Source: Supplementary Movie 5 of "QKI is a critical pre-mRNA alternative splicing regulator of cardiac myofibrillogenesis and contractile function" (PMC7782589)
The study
The authors use CRISPR/Cas9 to disrupt QKI, a gene for an RNA-binding protein, in human embryonic stem cells, differentiate the cells toward cardiomyocytes in a dish, and compare them with unedited cells to test what QKI does in heart muscle cell differentiation and function.

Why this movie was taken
It is one of a set filming monolayer cardiomyocyte sheets of control H1 cells and two QKI-deficient clones made from H1 (H1-7 and H1-8) at day 15 and day 30 of differentiation. This one is clone H1-7 at day 30. No drug or pacing is mentioned; the movies are of spontaneous activity. The image is greyscale, apparently transmitted light, with no fluorescent marker described. It is a single view with black bars above and below; the dark object at the bottom edge is not identified. No clock or scale bar is printed, and frame rate and magnification are not given. Many frames in the file are repeats (about 54 distinct of 227).

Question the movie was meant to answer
Does this cell sheet move spontaneously at day 30, and if so how strongly, how regularly, and with what coordination across the field?

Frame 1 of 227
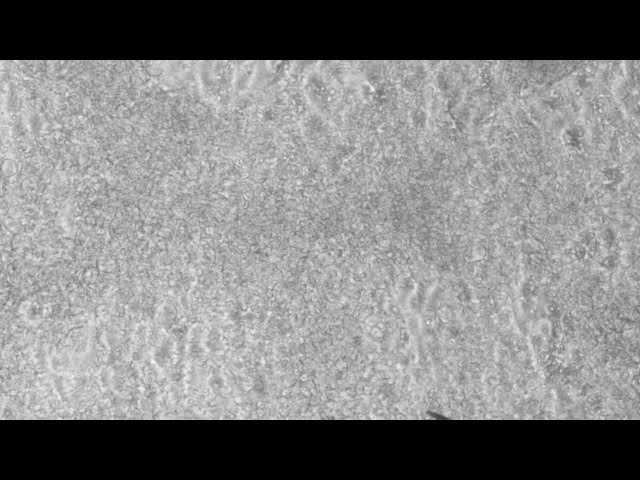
This is a confluent sheet of cells made by differentiating human embryonic stem cells toward heart muscle, here the QKI-deficient clone H1-7 at day 30. In unedited sheets of this kind, some cardiomyocytes depolarise on their own and gap junctions pass the action potential to their neighbours. Calcium enters each cell and triggers more release from the sarcoplasmic reticulum, and myosin then pulls on actin in the sarcomeres. Adherens junctions and desmosomes carry that force from cell to cell, so the whole layer twitches together. QKI binds RNA and regulates splicing, and in other work its targets include transcripts for sarcomere and cytoskeletal proteins. Losing it could therefore weaken the contractile machinery even where cells have a cardiac identity. The movie tests whether this sheet still moves, and how strongly, regularly and synchronously.

The cells cover the whole field as a dense, fine-grained layer with no large bare gaps, so they have survived and stayed attached. Smoother ridges and strands near the upper and lower edges are probably thicker or bundled tissue. They should serve as landmarks for any pull. Without a label, sarcomeres and cell types cannot be identified, and one still frame cannot tell a resting sheet from a contracted one.

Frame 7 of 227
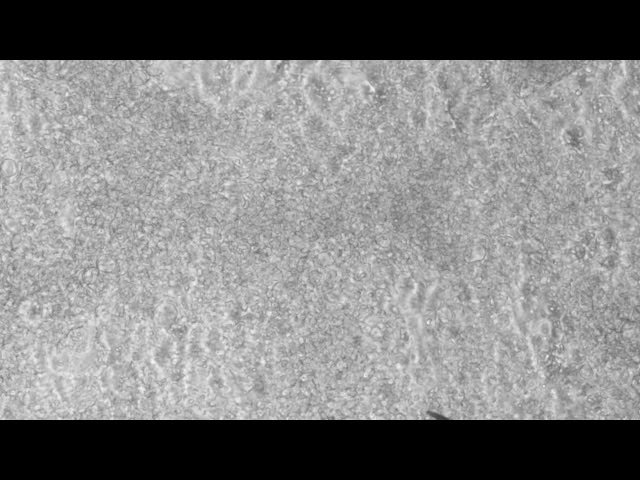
Part of the sheet is already moving, very weakly. The tissue around the forked ridge slides along the ridge's length, from its stem toward its fork, holding almost still until about frame 4 and then speeding up. By frame 7 it has moved only about a tenth of a thousandth of the field's width, which is too little to notice by eye. A smaller patch near the uppermost dark clump of cells drifts back over the same frames, while the dense tissue between them hardly changes. Movement held to separate patches, each with its own direction, is not the whole dish sliding and fits living tissue under changing tension.

A hold followed by a smooth slide is what cardiomyocytes probably show as a twitch ends, when calcium is pumped back into the sarcoplasmic reticulum, myosin lets go and stretched neighbours pull the tissue back. On that reading the film opened with the cells already shortened. The onset was not seen, so a weak pull in the opposite direction is not yet excluded.

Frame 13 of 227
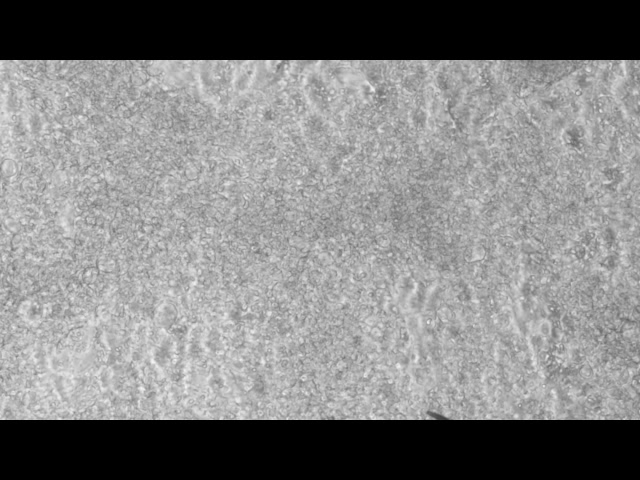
The tissue finishes a weak relaxation. The region around the forked ridge keeps sliding from stem toward fork, quickly at first and then more slowly, and is almost at a stop by frame 13. Counted from frame 1, the whole return covers less than a thousandth of the field's width. The patch near the uppermost dark clump and a small pale patch on the opposite flank also settle, the second later than the first. The centre of the layer moves least.

A decelerating return is expected of muscle relaxing: calcium leaves the troponin, cross-bridges detach and the elastic layer recoils toward rest. So some cells here probably are contractile, but they pull feebly or are held tightly by the dish and their neighbours. The last small step coincides with a refresh of the image, so the exact end of the relaxation is uncertain. Weak sarcomeres, which would fit loss of QKI, and too few cardiomyocytes both remain possible causes of so small a pull.

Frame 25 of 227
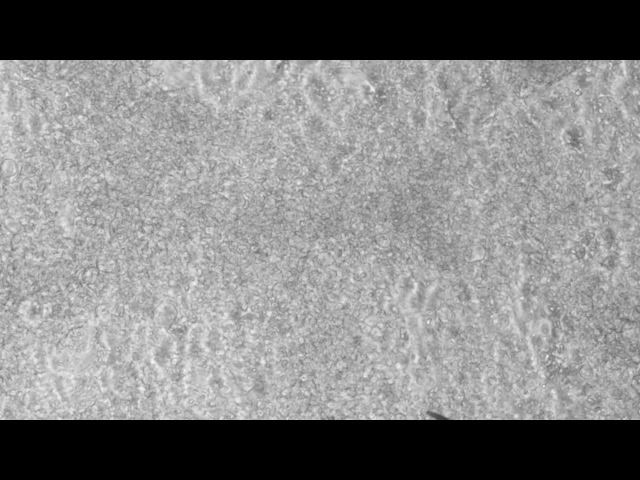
The sheet is at rest between contractions. After the weak relaxation around the forked ridge, the tissue there settles by a last barely measurable amount and then stays put through frame 25, as do the dark clumps, the smooth-edged cell and the patches that had moved on the two flanks. No new pull begins.

This is the mechanical counterpart of diastole: cytosolic calcium is probably low, cross-bridges are mostly detached, and the layer's elasticity has brought the tissue back to its resting length. Because the moving patches came back and stopped, they were probably not in a lasting contracture. Most frames here are copies of one another, so the rest is really sampled at its two ends. How long it lasts will depend on how fast the pacemaking cells drift back to threshold, which this movie cannot show directly.

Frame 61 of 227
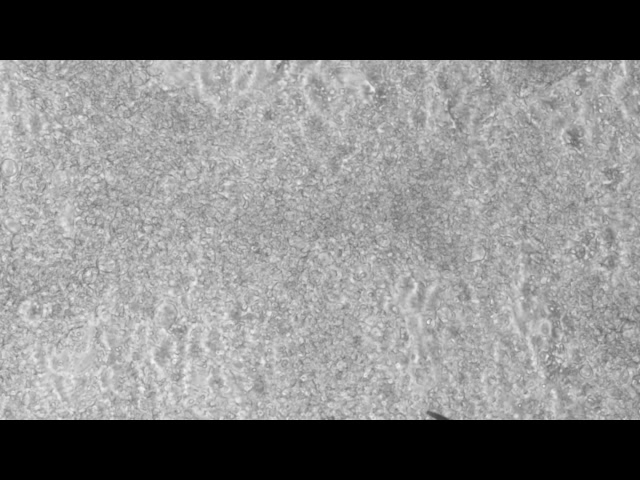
The sheet rests through this whole interval. The forked ridge, the patches that relaxed earlier and the dense, fine-grained middle all hold the same positions at frames 37, 49 and 61, so no twitch of the earlier size is seen. The earlier return took at least ten frames, so a repeat would probably have left a trace at one of these fresh images even though the frames between them are mostly copies.

The pause is therefore several times longer than the visible relaxation. In spontaneously beating human stem-cell cardiomyocytes the interval is set by slow diastolic depolarisation, through inward currents and calcium cycling, so slow automaticity in the driving cells is one explanation. A second is that the driving cells fire more often and only some of their beats reach these patches. Real time is unknown, so the pause cannot be converted to a rate.

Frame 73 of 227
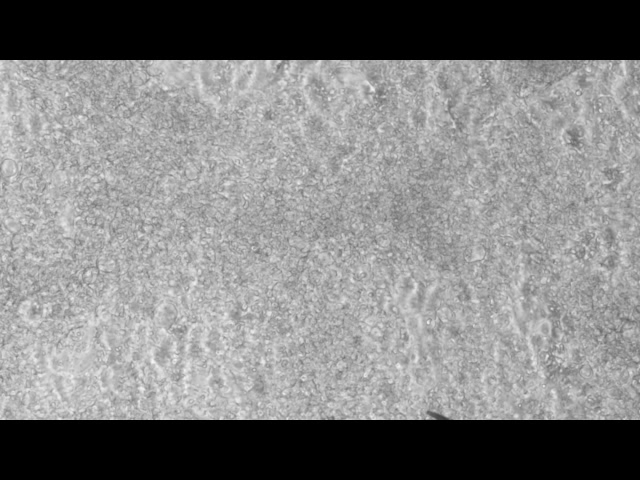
The sheet starts a weak contraction at the end of this interval. After a still stretch, the tissue around the forked ridge is pulled along the ridge from fork toward stem, the reverse of the return seen at the start of the film. It barely begins at frame 72 and reaches about 0.04% of the field's width at frame 73. The patch near the uppermost dark clump moves sideways in the same two frames, and most of the dense tissue does not move measurably.

A fast onset in the same place, opposite to the earlier relaxation, is what a repeated twitch looks like: an action potential lets calcium in, the sarcoplasmic reticulum releases more, and myosin shortens the cells. So at least some cells are excitable and contractile, which excludes complete failure of excitation or force. That two separate patches start within about a frame of each other suggests a shared electrical trigger. Passive dragging is less likely between patches so far apart with still tissue between them, though not excluded.

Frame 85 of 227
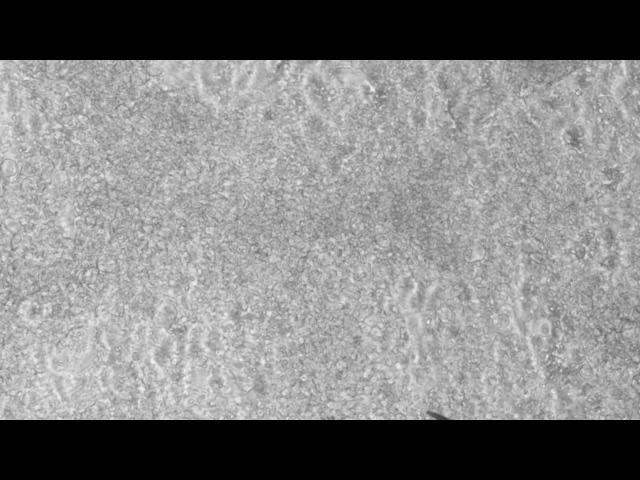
The contraction peaks and then relaxes. The tissue around the forked ridge reaches its greatest pull toward the stem at about frames 76 to 78, roughly 0.05% of the field's width, then slides back and is nearly at rest by frame 85. One visible twitch thus lasts about 13 frames, rising in about five and falling more slowly, as expected when calcium release is fast and its removal slower.

The patches are not exactly in step. The one near the uppermost dark clump is already at its greatest at frame 73 and clearly falling by frame 78, while a small patch on the opposite flank is still building at frame 73 and peaks at about frames 77 to 80. They also move in different directions. This could be slow or uneven conduction, with poor gap-junction coupling or few cardiomyocytes. It could also be mechanical: on rigid dishes, healthy sheets with uniform action potentials still show uneven, multiphasic motion because cells of different strength pull on one another [PMC9299844]. A voltage or calcium dye would separate these.

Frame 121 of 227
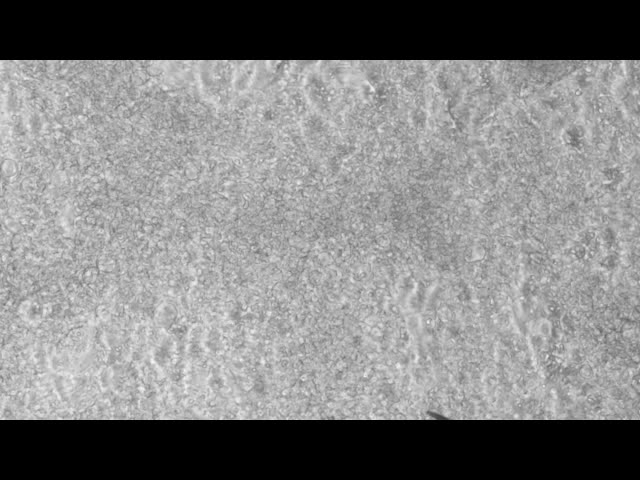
The sheet is again at rest. The forked ridge region settles by a last small amount after the twitch and then keeps its position at frames 97, 109 and 121, as do the patches near the uppermost dark clump and on the opposite flank. The slight softening of the grain is image quality, not cells thickening.

The quiet bears on coordination. If each contractile patch followed its own pacemaker, they would be expected to twitch at unrelated times, and some would probably be caught moving during this long pause. None is. So although the patches were not exactly in step within the twitch, they rest together, which suggests that one driver or a coupled group starts them all. Loss of coupling therefore appears partial at most. The small size of the pull is better explained by weak sarcomeres, few contractile cells or firm attachment to the dish, which the movie cannot tell apart.

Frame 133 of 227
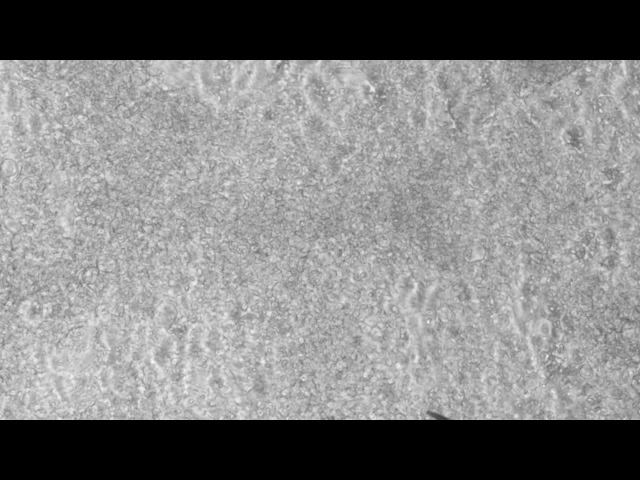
The sheet remains at rest through frame 133. The forked ridge, the dark clumps, the smooth-edged cell and the patches that twitched earlier keep their positions, and the crisper grain is only image quality. The pause since the last twitch is now about as long as the previous one was at frame 61, so another beat would soon be due if the rhythm is regular.

The layer shows no new rounding, blebbing or detachment, so injury during filming is an unlikely reason for how weakly it moves. The feeble, infrequent twitch looks more like a standing property of this sheet. Whether it comes from losing QKI cannot be read from this clone alone. That needs the unedited H1 sheet at the same age, and the second clone, H1-8, to guard against a peculiarity of this line or dish.

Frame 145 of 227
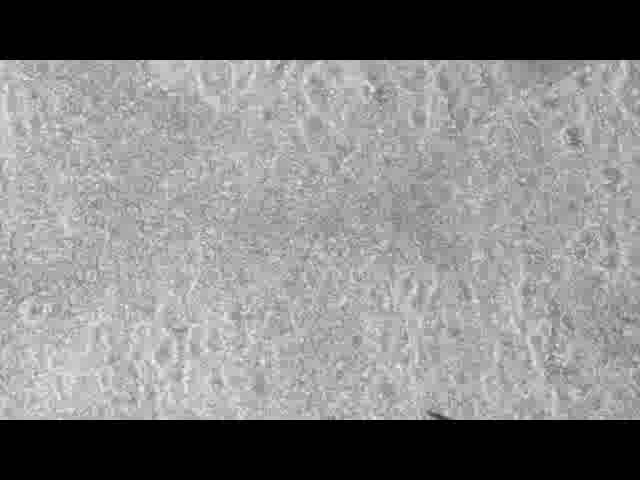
A third weak contraction begins. At frame 144, while the image is still sharp, the tissue around the forked ridge alone starts to move from fork toward stem, and by frame 145 it has most of the pull seen in the earlier twitches. This onset comes 72 frames after the previous one, and it is in the same place and direction.

Recurrence at one site suggests a fixed contractile focus, probably cardiomyocytes in or under the ridge, restarted by a slow but steady pacemaker. At frame 145 compression erases fine detail, so the smooth-edged cell fades without dying or detaching, and the smaller flank patches cannot be followed reliably. The ridge moves clearly before the rest of the field does at frame 144, but by one frame only, which may reflect that its larger shift is recorded first. The pull is again tiny, so force transmitted to the layer remains the weak step.

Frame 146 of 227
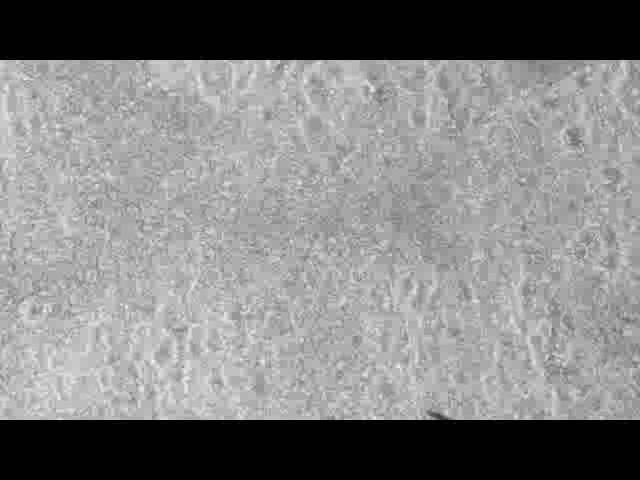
The tissue around the forked ridge stays contracted across this single step. Its displacement toward the stem is about the same at the two frames, or slightly larger at the second, which puts the sheet near the peak of the twitch. Calcium is probably still high here and myosin still attached, with shortening slowed by the elastic resistance of the layer and the dish.

The fine grain also changes, but that is compression and has no shared direction. With detail this degraded, a difference between the two frames smaller than the movement itself cannot be measured, and the weaker patches on the flanks are lost in it. The step therefore confirms a held contraction at the ridge and says nothing reliable about whether the other patches are in phase with it.

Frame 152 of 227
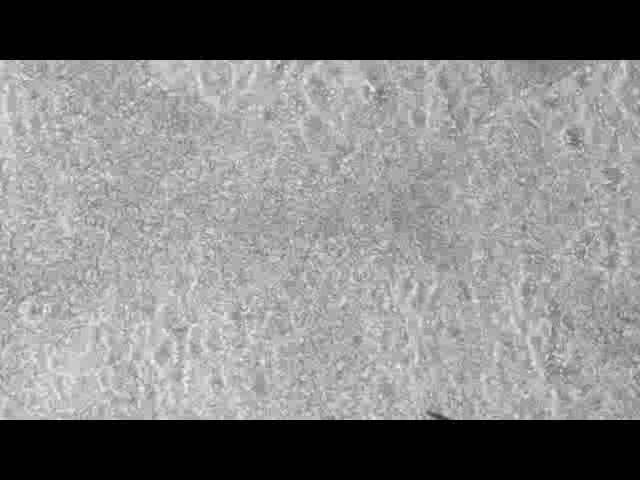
The twitch at the forked ridge holds and then probably begins to relax. The tissue stays pulled toward the stem through about frame 150, at nearly the size of the earlier twitches, and its displacement is somewhat smaller at frames 151 and 152. This is the order seen in the previous beat, a short hold followed by a slower return, as the sarcoplasmic reticulum takes calcium back and cross-bridges let go.

The abrupt change of grain across the whole layer in one step is re-encoding, and should not be mistaken for a synchronous twitch, because it does not move the landmarks in related directions. It does make the measurement coarse: the ridge's displacement stands clear of the noise, but the start of the decline does not. Movement of the ring-shaped cell, the dark clumps and single cell borders is too small to judge here.

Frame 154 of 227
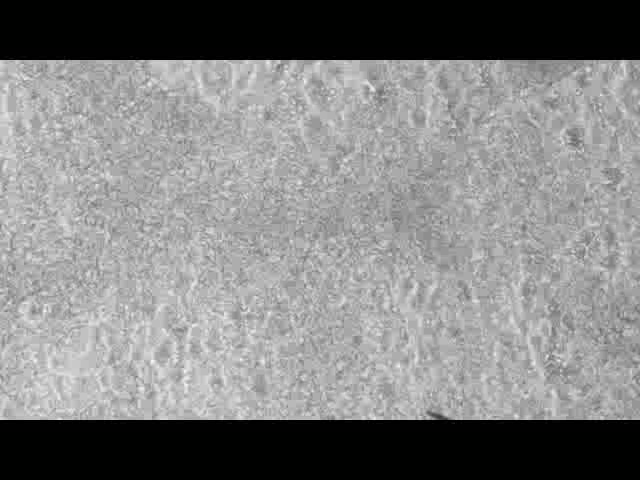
The tissue around the forked ridge is relaxing. In two frames its displacement falls from about two-thirds to about two-fifths of the full twitch, moving back toward the fork, so the ridge region does not simply hold still. The direction and slow fall match the previous beats and fit calcium being removed while the stretched layer recoils.

The outline of the long strand becomes more continuous in the last step, but its ends and course stay put. That is recovered image detail, not cells pulling the strand taut. The strand lies beside the moving ridge yet shows no shift large enough to measure here, so the pull fades over a short distance. Either few cells take part, or firm attachment to the dish stops the force from spreading.

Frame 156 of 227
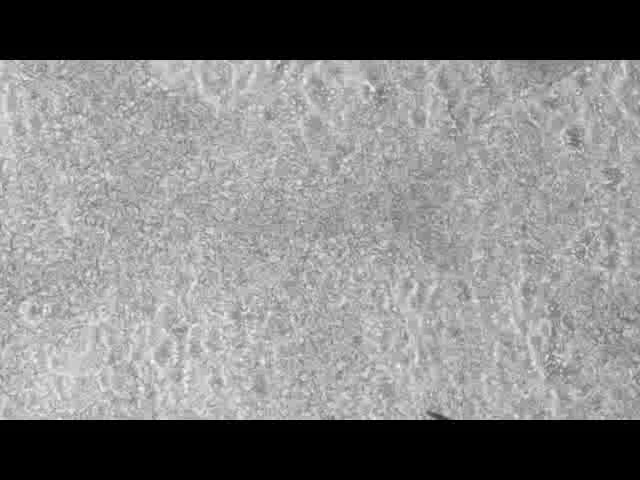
The relaxation is nearly over. The tissue around the forked ridge keeps about a third of its displacement and changes little between frames 154 and 156, so the fast part of the recoil has passed. A slowing tail is expected in muscle as the last calcium is cleared and the remaining cross-bridges detach against a viscous, elastic layer.

The grain changes most in the densely packed middle, but the small ring-like outlines there stay in place, so this is recovered detail and not cells shortening. The centre has been the least mobile part of the sheet in the earlier twitches too. Its cells may be non-contractile, or balanced by equal pulls from all sides. Frame 155 is essentially a repeat, and noise is still high, so a small step in the tail could be missed.

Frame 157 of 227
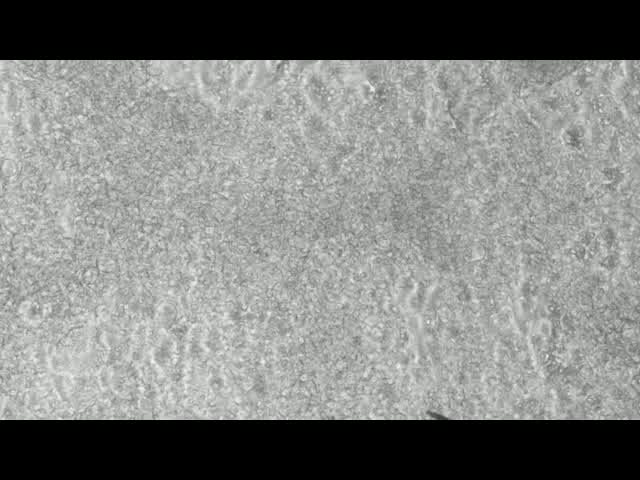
Fine cell outlines return as the image is refreshed, and they show the sheet late in relaxation. The forked ridge region still sits slightly toward its stem, by about a quarter to a third of the twitch, and the patches on the flanks also have a small residue. The one-step sharpening across the field is not itself a contraction.

The smooth-edged cell and the small rounded cells in the dense tissue are visible again, intact and attached, so their fading was not rounding or death, and the layer came through another contraction without tearing or peeling. A small residue this late could be slow relaxation, for example from sluggish calcium removal. It could also be image blocks carried over from earlier frames, so slow relaxation is only a possibility. The returned detail confirms that the earlier movement at the ridge was reversible.

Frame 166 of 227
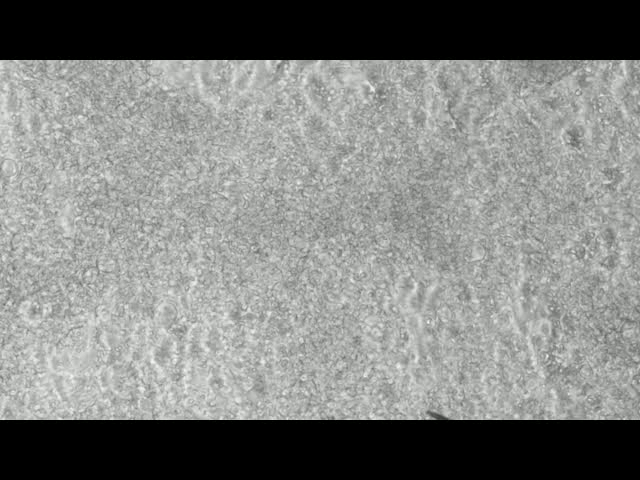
The sheet is in the last tail of relaxation. The forked ridge region creeps a little further back toward its resting place, and the flank away from the long strand, with its ring-shaped cell and thin dark borders, has at most a very small residual shift that is also shrinking. No new contraction starts.

On that flank the thin cell borders stay straight, so no single cell there is visibly shortening against its neighbours. The slow tail is of interest because relaxation in cardiomyocytes depends on calcium uptake by the sarcoplasmic reticulum, and in mouse heart QKI loss altered splicing of calcium-handling as well as sarcomere transcripts [PMC10202634]. The movie cannot show that this happens here, and part of the residue may be image blocks not yet refreshed. A calcium dye would show whether calcium itself falls slowly.

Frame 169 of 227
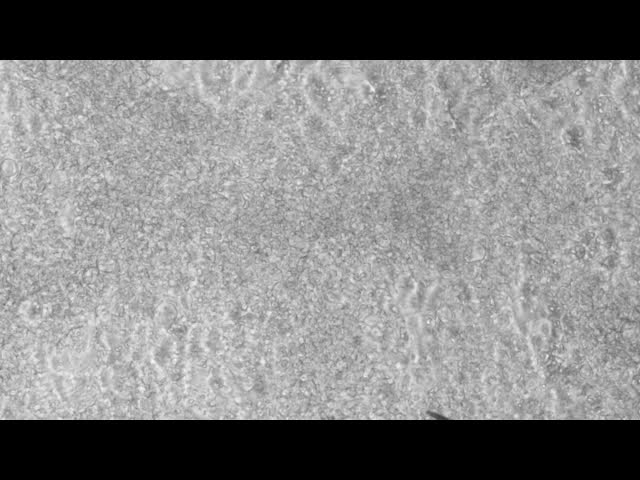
The sheet is back at rest. With a fresh image at frame 169, the forked ridge region has returned to its resting place, and on the flank away from the long strand the paired curved cell borders, the pale elongated patch and the rounded outline keep their mutual distances. The slight change in tone is re-encoding, not cells thickening.

The return is complete to within what can be measured, so each contraction so far has been elastic: the patches move out, come back and leave no lasting deformation. That argues that the layer's junctions and matrix anchors hold under the small force the cells make. The curved borders do not bow, so no cell there is shortening alone at this moment. The remaining question is why the pull is so small, and stillness at rest does not answer it.

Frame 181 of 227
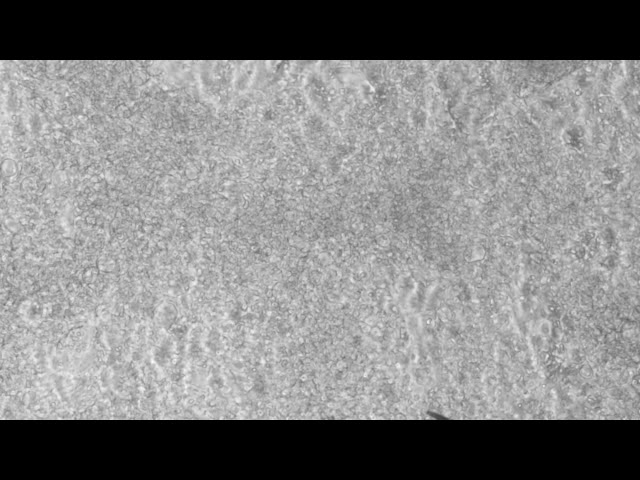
The sheet rests through frame 181. The forked ridge, the clumps, the smooth-edged cell and the pale strand between them hold their positions at every fresh image, with detail good enough that a twitch of the earlier size would show.

The quiet is a pause between contractions, not cells locked in shortening. Cardiomyocytes in contracture, with calcium staying high and myosin unable to let go, would not return to the same resting position after each twitch as these do. A relaxed or only weakly tensed sheet is the likelier state, although resting tension cannot be measured here. The patches rest together again, including those that peaked at slightly different times in the clearer second twitch, which supports a common trigger and not several free-running pacemakers.

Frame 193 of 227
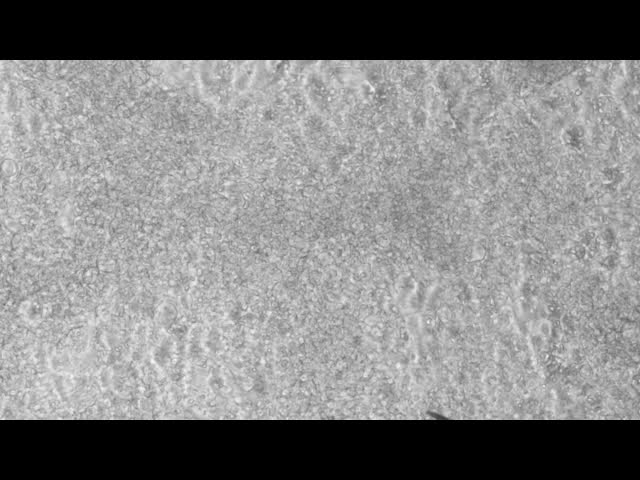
The sheet is still resting through frame 193. The long strand, the ring-like cell against it, the forked ridge and the dark clumps keep their positions. The teardrop-shaped cell near the strand's lower end fades in the last step but stays in place, so compression has erased detail and the cell has not rounded up.

The pause matches earlier ones in length so far, which fits a slow pacemaker. Age is one possible influence: as stem-cell-derived cardiomyocytes mature, stronger inward-rectifier potassium current can hold them nearer rest and slow automaticity. Too few pacemaking cells, or many non-muscle cells loading them electrically, would slow the beat as well. Pacing would test whether the cells can follow a faster rate, and whether the pull stays small when excitation is supplied from outside. If it does, force generation is the weaker link.

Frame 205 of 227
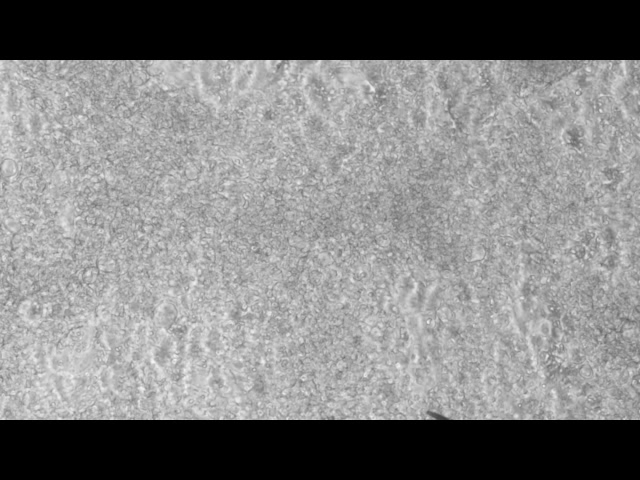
The sheet stays at rest through frame 205. The forked ridge, the dark clumps, the radiating cluster beneath them and the smooth-edged cell keep their positions, and the differences in grain share no direction.

Since contraction has been seen but is small and patchy, the useful measurements are of how many cells are muscle and how well they are built. Troponin T staining would show whether only scattered cells became cardiomyocytes, and α-actinin whether their sarcomeres are aligned. Both faults have precedent: knocking out QKI in human embryonic stem cells lowered troponin T expression and impaired formation of cardiomyocytes [PMC9122611], and deleting it in adult mouse heart severely disrupted sarcomeres [PMC10202634]. Moving patches set in still tissue would fit scattered muscle, but weak cells held by the dish would look similar.

